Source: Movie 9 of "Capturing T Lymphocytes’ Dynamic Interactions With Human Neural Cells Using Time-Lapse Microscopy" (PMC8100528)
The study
The authors place activated human CD8+ T cells from healthy blood donors on primary human fetal astrocytes or neurons, film them for 2 h, and track how individual T cells move and interact with the neural cells.

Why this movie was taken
It is one of four short examples, each illustrating a T cell behaviour class that the authors assigned by eye from cell shape and general movement. A single 3D view shows computer-reconstructed surfaces, not raw fluorescence: T cell in green (CFSE dye), astrocytes in transparent magenta (Orange CMRA dye). Parts of the T cell seen through the astrocyte surface look paler. Spinning-disk confocal, 40x, 21 z-slices, one image per minute; the printed clock runs from 50 to 61 min. Gridlines 10 µm. Whether these astrocytes were untreated or pretreated with IL-1β is not stated.

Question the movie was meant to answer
How do the T cell's shape, its position and its contact with the astrocyte behave over these minutes?

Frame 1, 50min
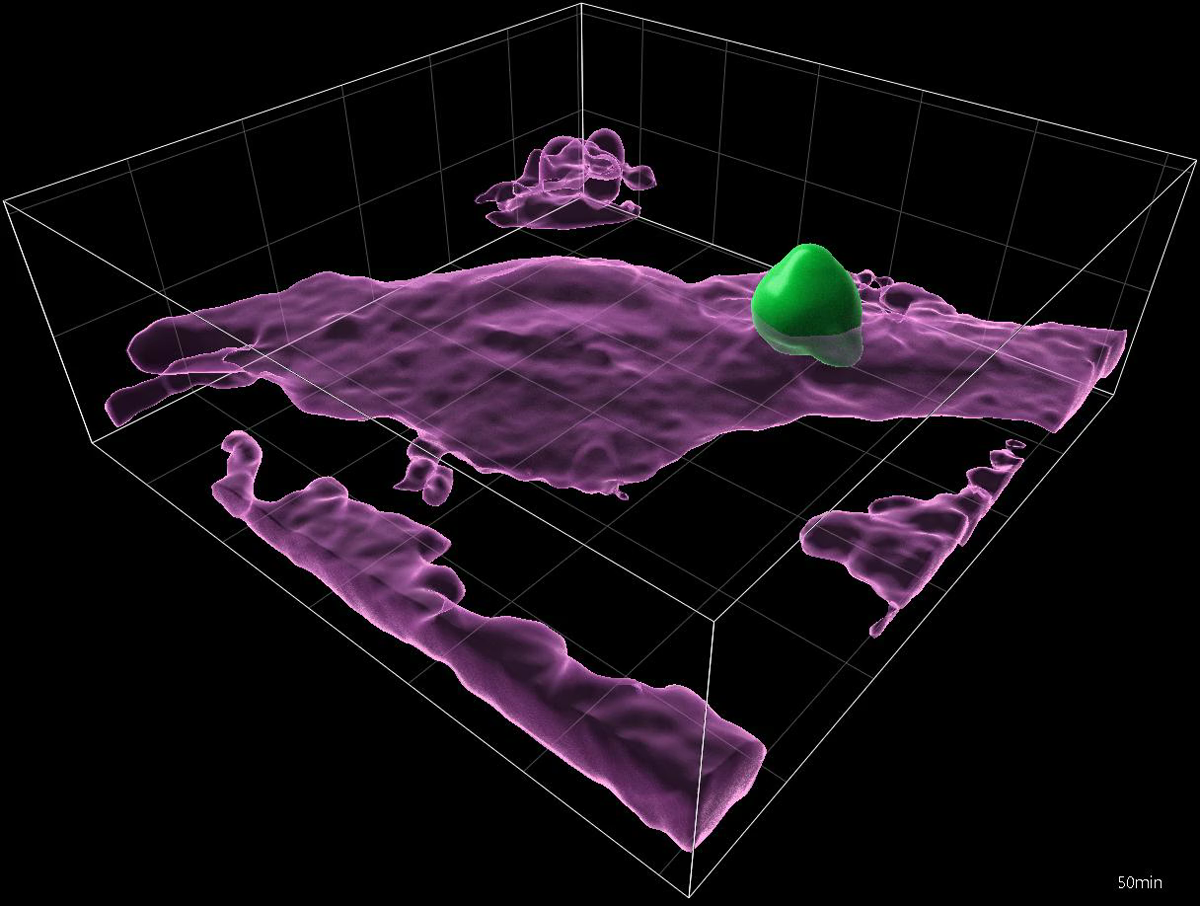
An activated human CD8+ T cell has settled on a fetal astrocyte, and the film asks what it does with that contact. A T cell searching a surface usually polarises: actin polymerisation pushes out a leading edge, myosin II contracts the rear, and adhesion molecules such as LFA-1 binding ICAM-1 provide grip. When receptors or integrins engage strongly, T cells often slow down, round up or flatten, and may build a synapse through which CD8+ cells can deliver cytokines or lytic granules. The astrocyte is adherent and much larger, and serves as both substrate and potential partner.

At 50 min the T cell is compact, roughly one 10 µm grid square across, with a blunt peak on top and no long leading edge or trailing uropod, so it is not strongly polarised at this moment. It sits where the astrocyte's broad body narrows into a thick process. Its base shows paler through the astrocyte surface, so the two cells are closely apposed and the T cell is probably nestled into a dip in the astrocyte; limited axial resolution and surface thresholding could exaggerate that overlap. The astrocyte is spread and continuous, with no obvious damage. One frame cannot distinguish stable adhesion from a pause in crawling, and the surfaces do not report synapse formation or killing.

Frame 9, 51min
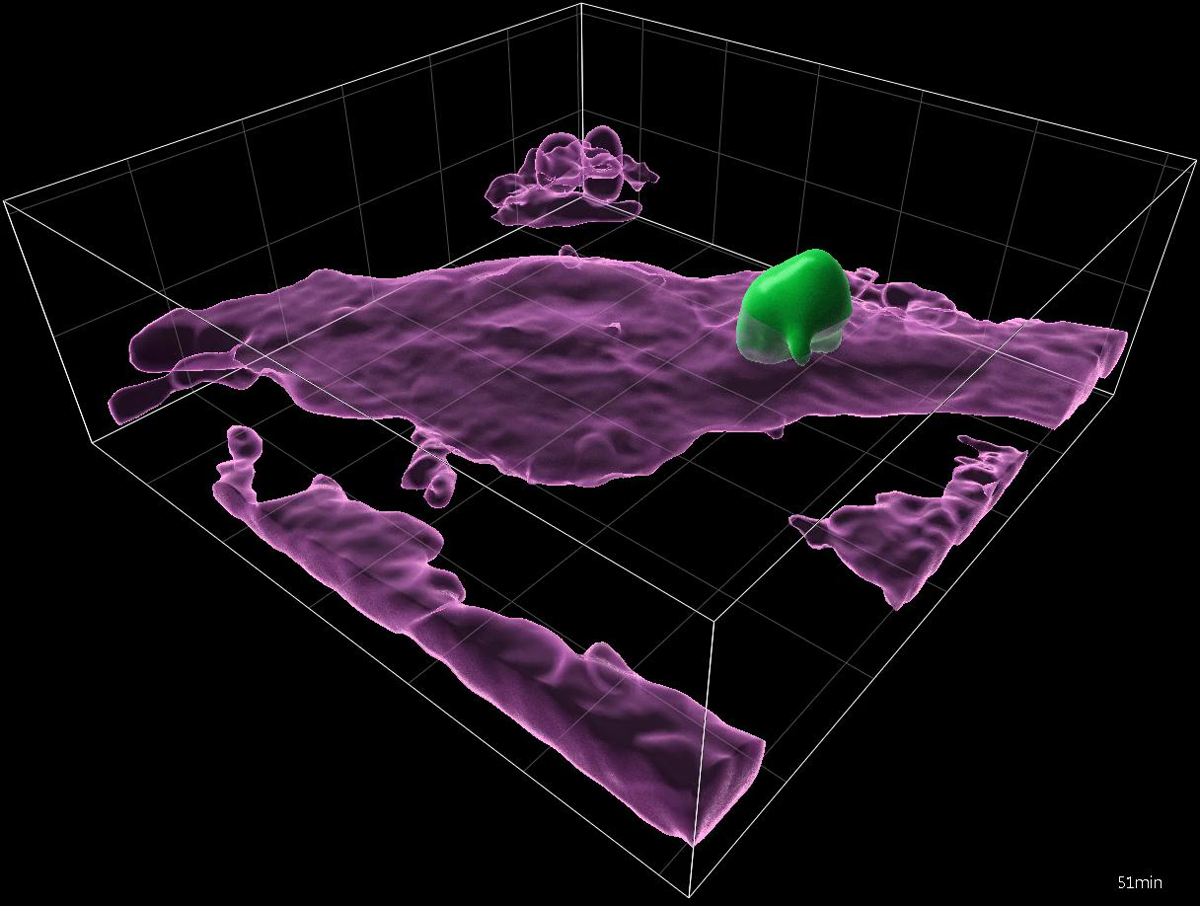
The T cell stays on the same patch of astrocyte and remodels its shape rather than crawling away. Its body moves only about 1 µm toward the broad part of the astrocyte, little for a cell type that can travel several µm per minute when migrating freely. Meanwhile its peaked top becomes a broader, slanted dome, and a blunt finger a few µm long appears at its base.

The finger is fully visible while the base on either side shows paler through the astrocyte, so it probably lies over the astrocyte's surface rather than being sunk into it. Local actin polymerisation is the likely driver, with the T cell probing the astrocyte membrane while adhesions hold its body; a pressure-driven bleb could look similar. With the rest of the cell still compact, this is not yet a committed leading edge.

The main astrocyte keeps its overall form. Small changes at astrocyte edges could be membrane ruffling or surface-threshold flicker.

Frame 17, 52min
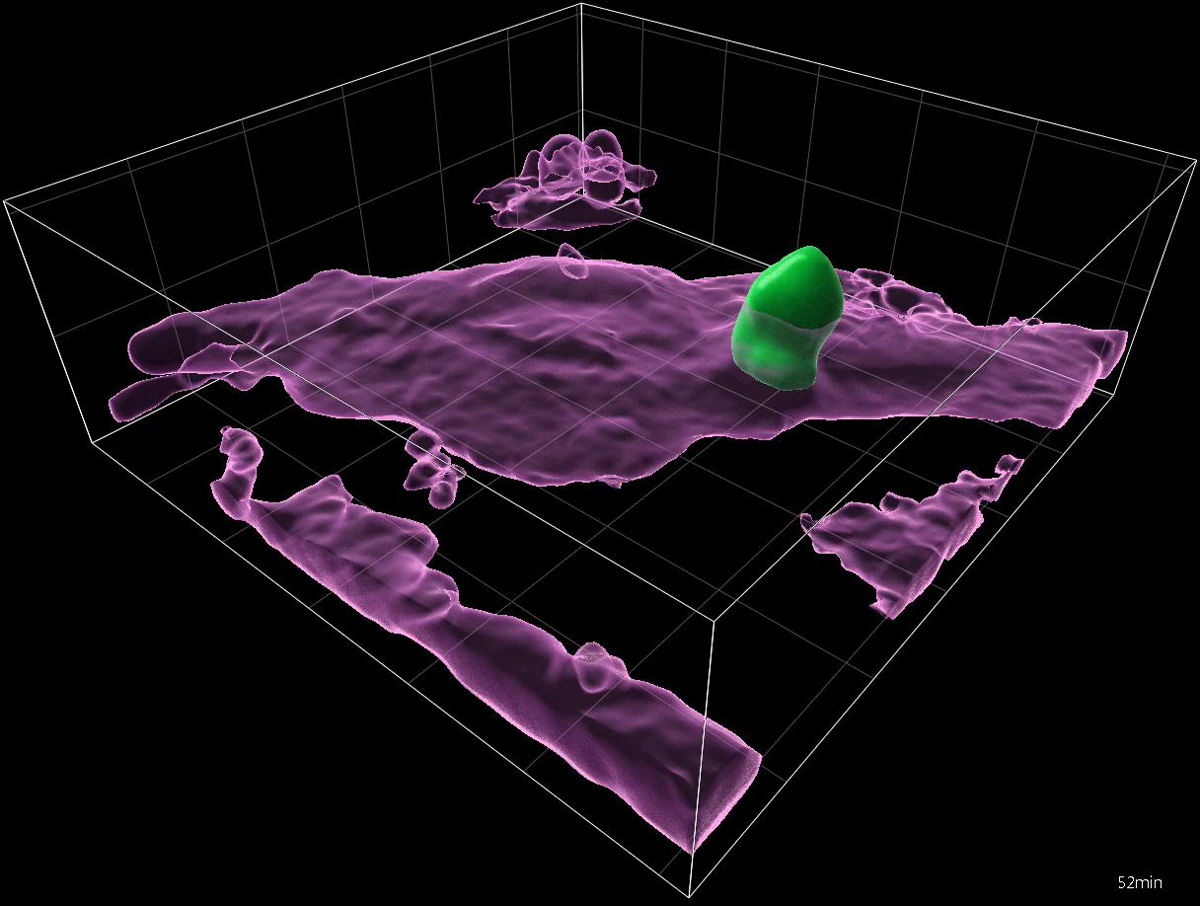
The T cell now pushes its base deeper into or under the astrocyte while keeping its place. The narrow finger is gone as a separate structure, and a broad, blunt lobe extends about 2 µm beyond the old base, so the cell becomes taller and narrower with a pointed top. Roughly the lower half, including the whole new lobe, shows paler through the astrocyte surface. The finger either widened into this lobe or was withdrawn as another protrusion grew; one-minute sampling cannot tell which.

Actin-driven protrusion at the contact, with cortical contraction squeezing the upper body, would probably produce this shape. The T cell could be indenting the astrocyte, slipping beneath its edge, or being partly wrapped by astrocyte membrane; axial blur and thresholding make true penetration uncertain. The lengthening favours active probing over passive resting, but does not show a synapse. The main astrocyte stays spread and continuous, with no visible sign of injury.

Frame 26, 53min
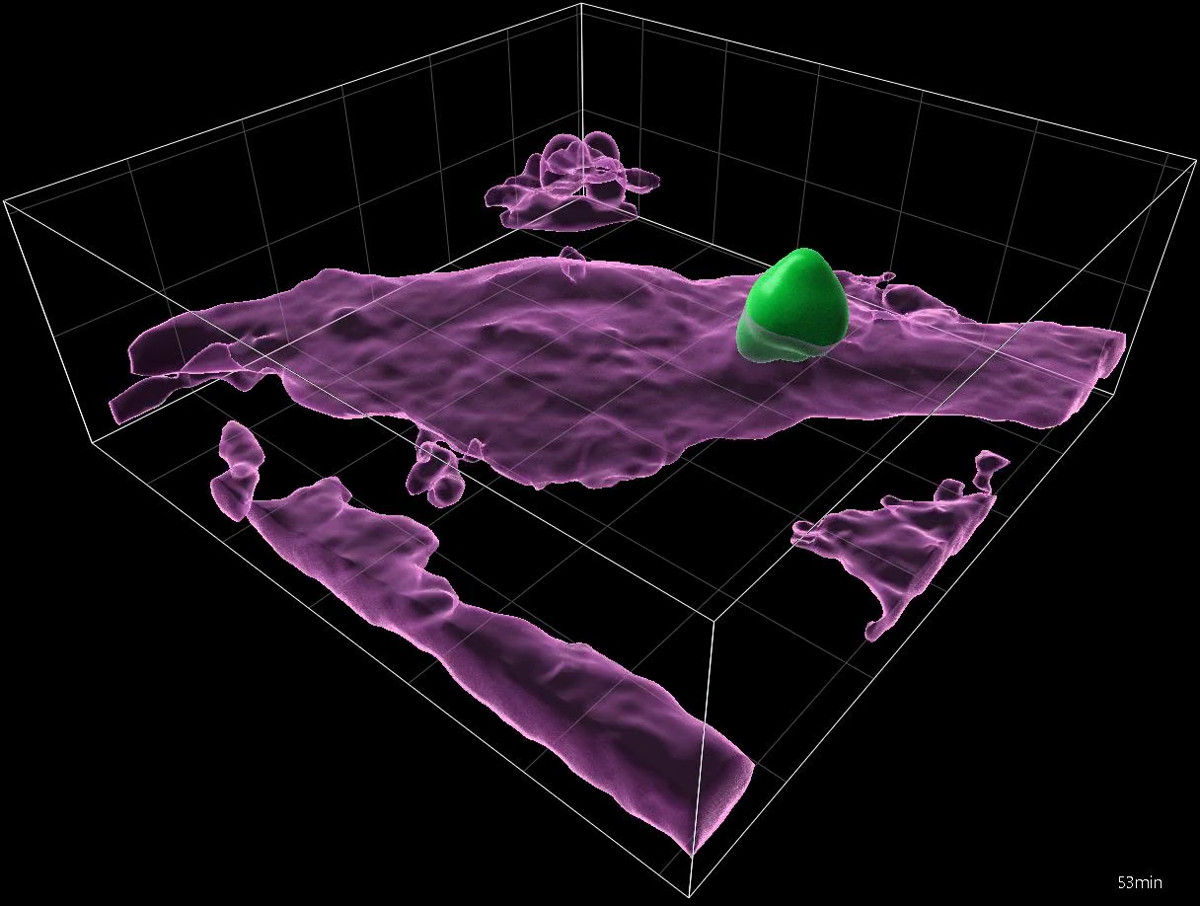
The T cell pulls back the lobe it extended a minute ago, so that push into or under the astrocyte was a brief probe rather than the start of sustained entry. Its base withdraws by roughly 2–3 µm while its top barely moves, and the tall, narrow cell becomes a compact cone with a wider lower body. Only about the lowest quarter to third now shows paler through the astrocyte, with a small blunt bulge left on the side facing the astrocyte's broad body.

Actin disassembly in the lobe and myosin II contraction probably drew it in, while remaining adhesions kept the cell at the same site. Extension and retraction within two minutes fit repeated sampling of a surface, though a bleb refilling and collapsing is also possible. The smaller overlap could mean a shallower contact, or some flattening along the viewing direction. The main astrocyte keeps its overall shape, showing no lasting dent where the lobe was.

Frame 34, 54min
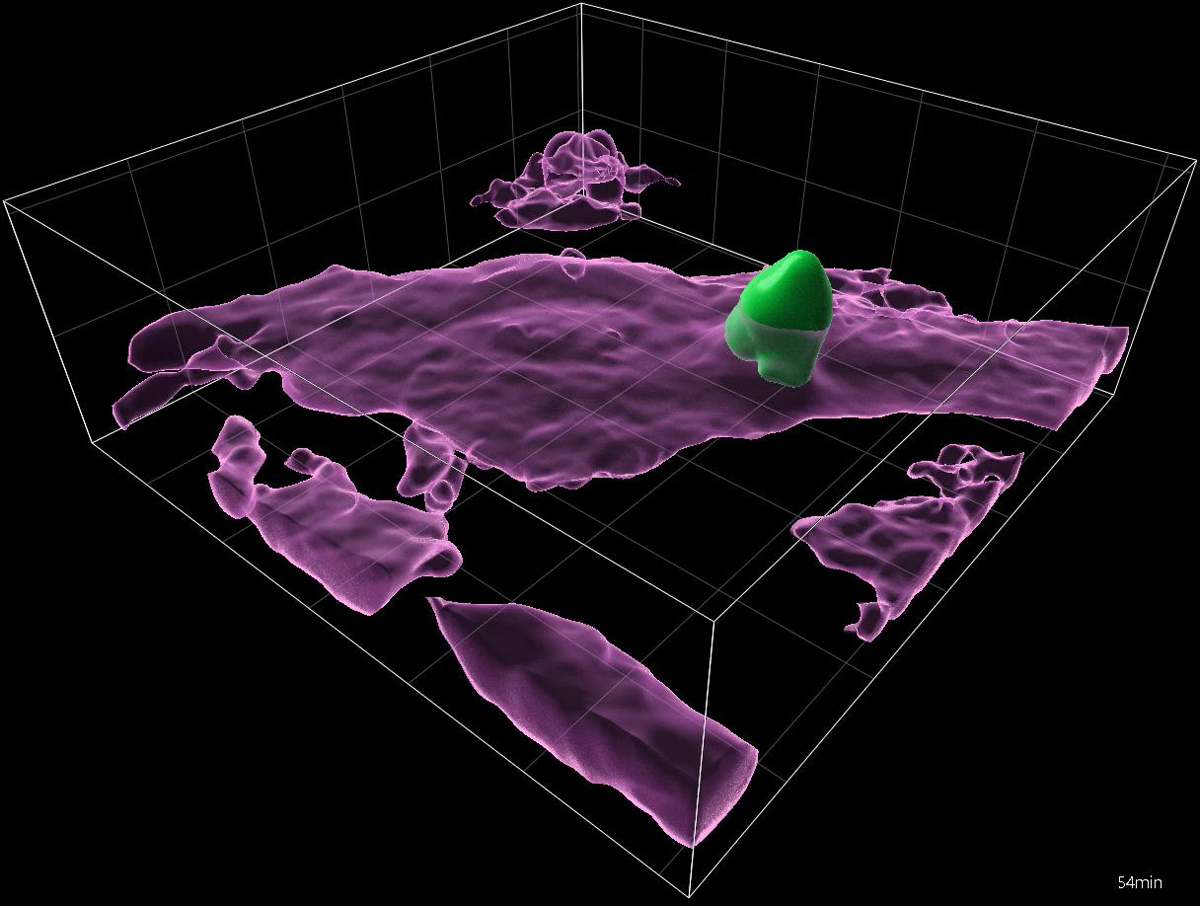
The T cell starts a second round of probing at the same site, so the withdrawal at 53 min was part of a cycle rather than a release from the astrocyte. Its top stays almost still while its base drops again by about 2–3 µm. This time the base splits into two blunt lobes, one pointing down and the other toward the astrocyte's broad body. The lower half or more, including both lobes, now shows paler through the astrocyte surface, so the overlap has returned.

Two competing sites of actin assembly, with a cleft held back between them, would probably give this forked base; paired blebs are also possible. With neither lobe dominating the direction, the cell has not committed and remains anchored.

The main astrocyte keeps its form. A neighbouring astrocyte strip, far from the T cell, now appears broken at its waist. That waist was still about 4 µm across a minute ago, so it was not a mere thread; a weakly stained stretch dropping below the surface threshold is still likelier than severing within a minute.

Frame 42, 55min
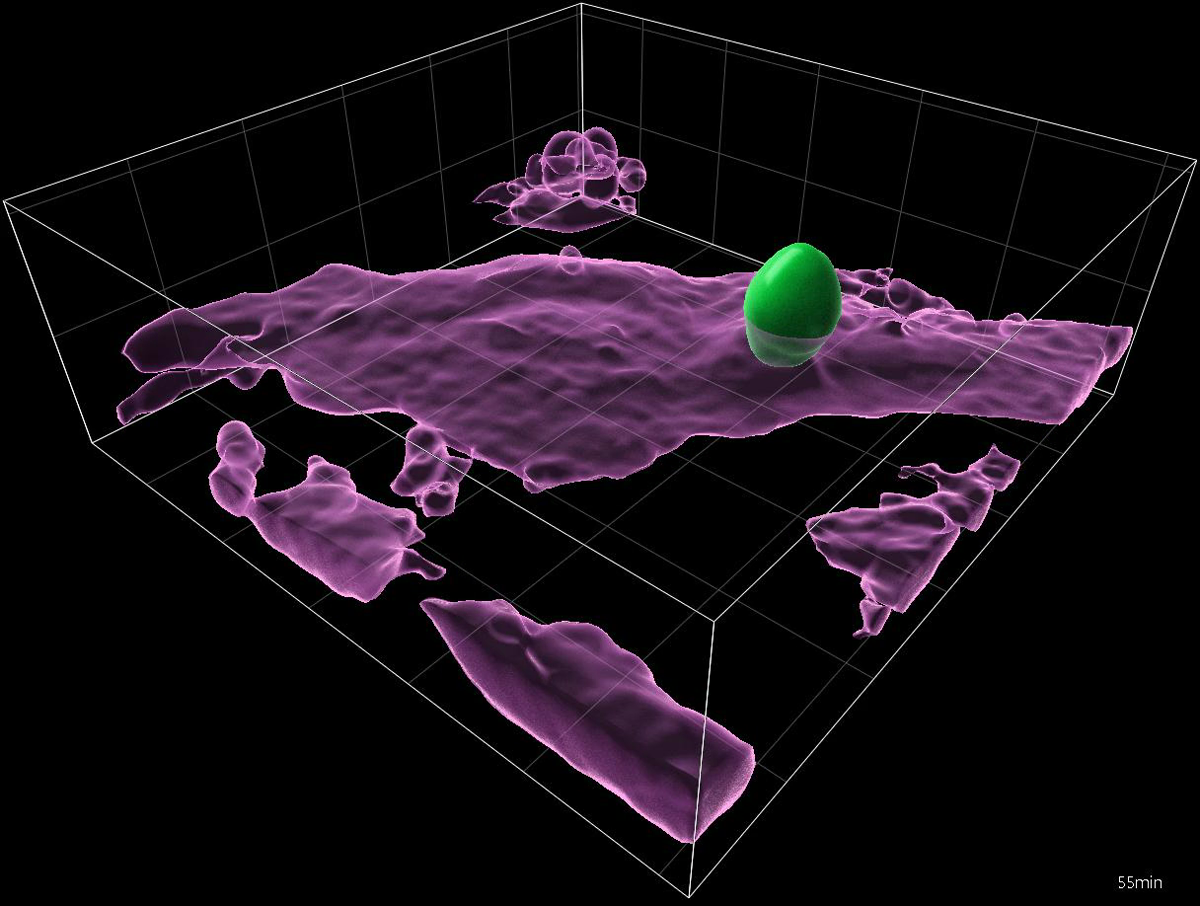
The T cell ends its second probe by drawing in both basal lobes and rounding into a smooth egg, the most symmetrical shape it has taken so far. Its base withdraws by about 2 µm while its top rises only slightly, and only about the lowest third or less still shows paler through the astrocyte. Actin assembly has probably stopped at both lobes, letting myosin-driven cortical tension round the cell; two collapsing blebs would look similar.

Extension at 52 and 54 min, each reversed a minute later, strengthens the case for repeated probing, although one-minute sampling could miss faster cycles. The body shifts only about 1 µm toward the astrocyte's process, so neither lobe became a leading edge. Remaining overlap suggests contact persists, but rounding could also mean weakened adhesion before detachment.

The main astrocyte shows no lasting dent or damage. The distant strip stays broken, but a thin stub now points into the gap, fitting a dim bridge near threshold.

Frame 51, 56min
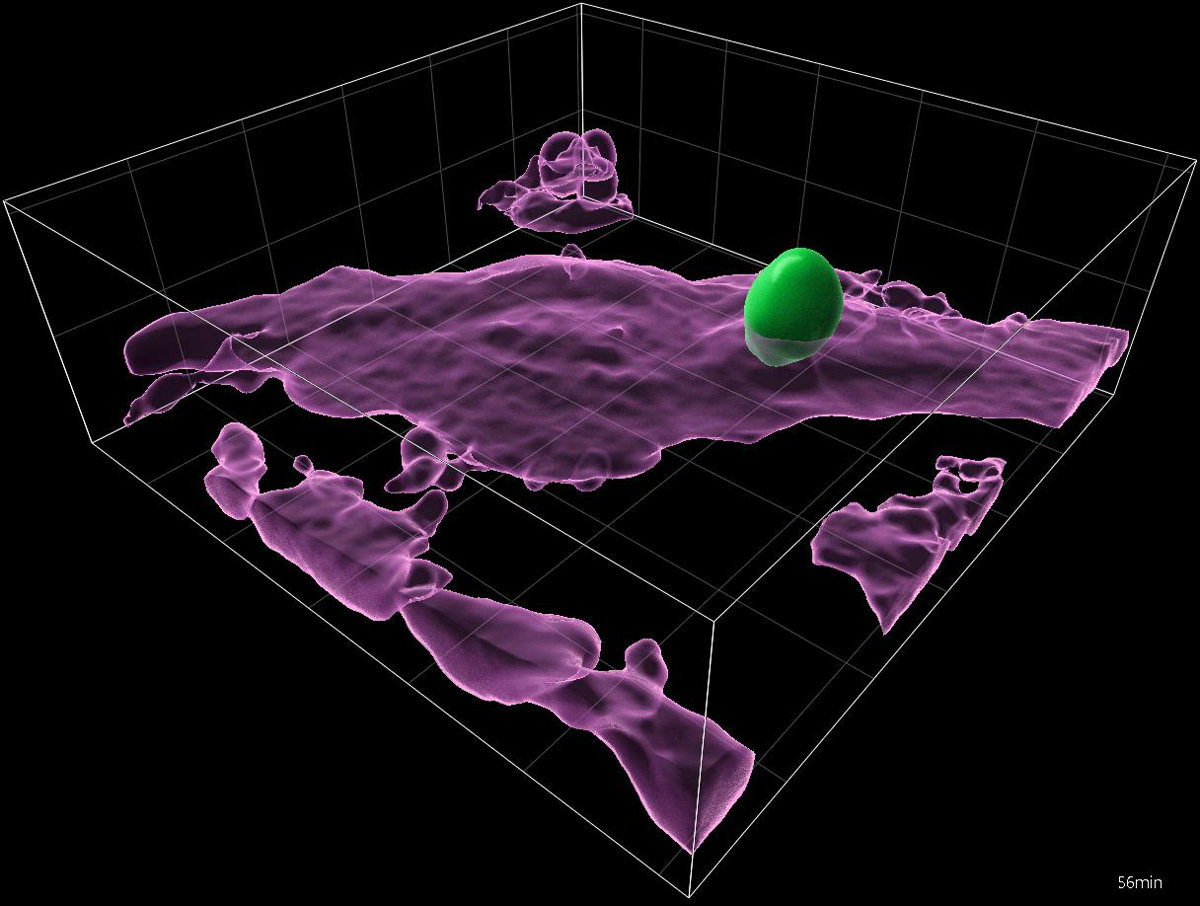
The T cell pauses rather than starting a third push. After extending at 52 and 54 min and retracting a minute later each time, it stays compact and egg-shaped, so the probing does not keep a strict two-minute rhythm. Its base stays at the same depth and its top settles by well under 1 µm. The slight lean, with the base toward the astrocyte's broad body and the top toward its process, is too small to count as polarisation.

About the lowest quarter still shows paler through the astrocyte, mostly on the side facing the broad body. That persistent overlap and the unchanged position make imminent detachment less likely. Cortical tension is probably holding the cell round while residual adhesions anchor it; whether this is rest or a more stable contact is unclear.

The main astrocyte remains intact. The distant strip is continuous again, supporting a dim waist crossing the surface threshold rather than severing.

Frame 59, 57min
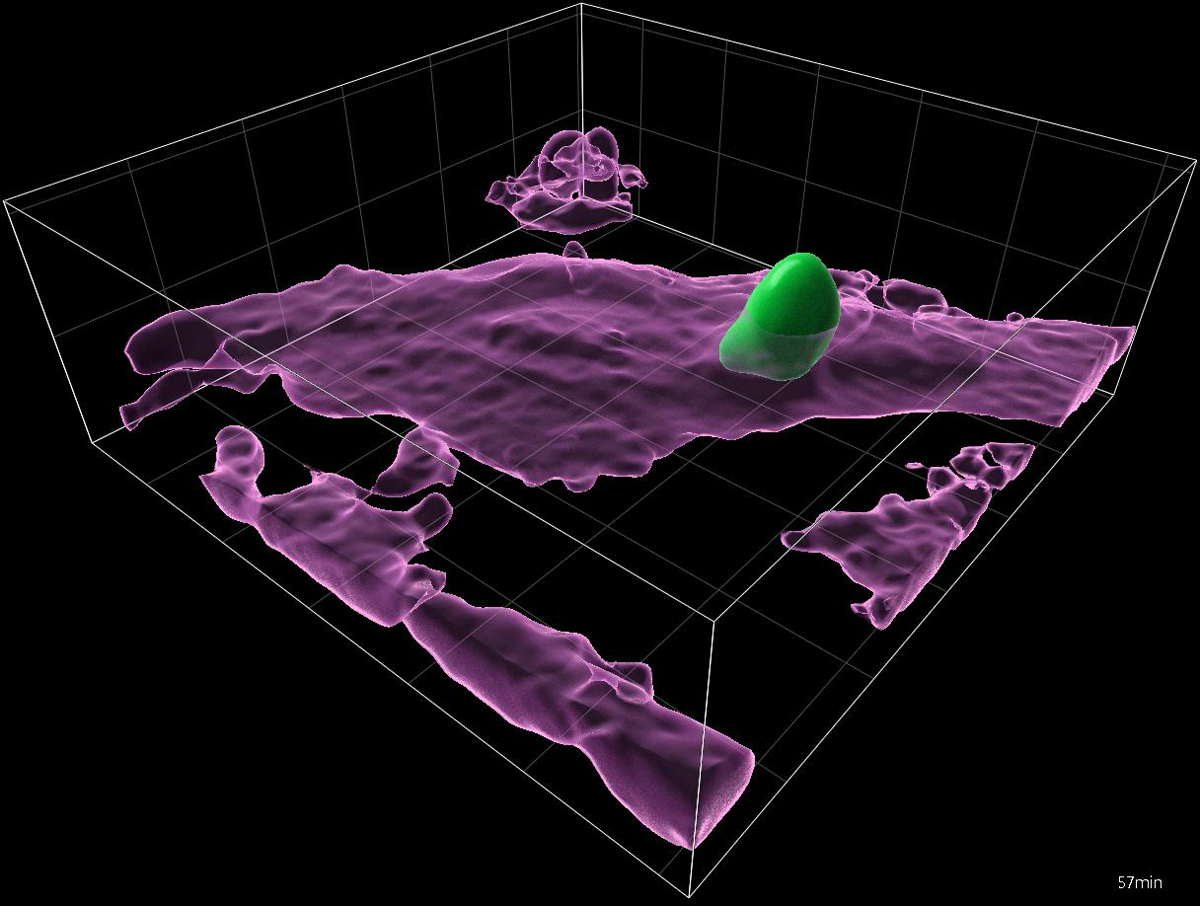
The T cell begins a third round of probing, so the compact shape at 56 min was a pause between protrusions rather than a switch to rest. A single blunt lobe now extends about 2–3 µm from its base toward the astrocyte's broad body, and the base sinks by 1–2 µm. The opposite flank hardly moves and the top drops only slightly. Roughly the lower 40% of the cell, including most of the lobe, shows paler through the astrocyte, so the overlap has grown again.

The lobe emerges on the side where overlap persisted at 56 min, and where one of the two lobes pointed at 54 min. Actin assembly is probably restarting at a favoured contact site, perhaps guided by adhesion or easier space there, though a bleb remains possible. This gives the cell a mild front-to-back asymmetry, but without body displacement it is not yet crawling.

The main astrocyte stays continuous, with only small edge changes.

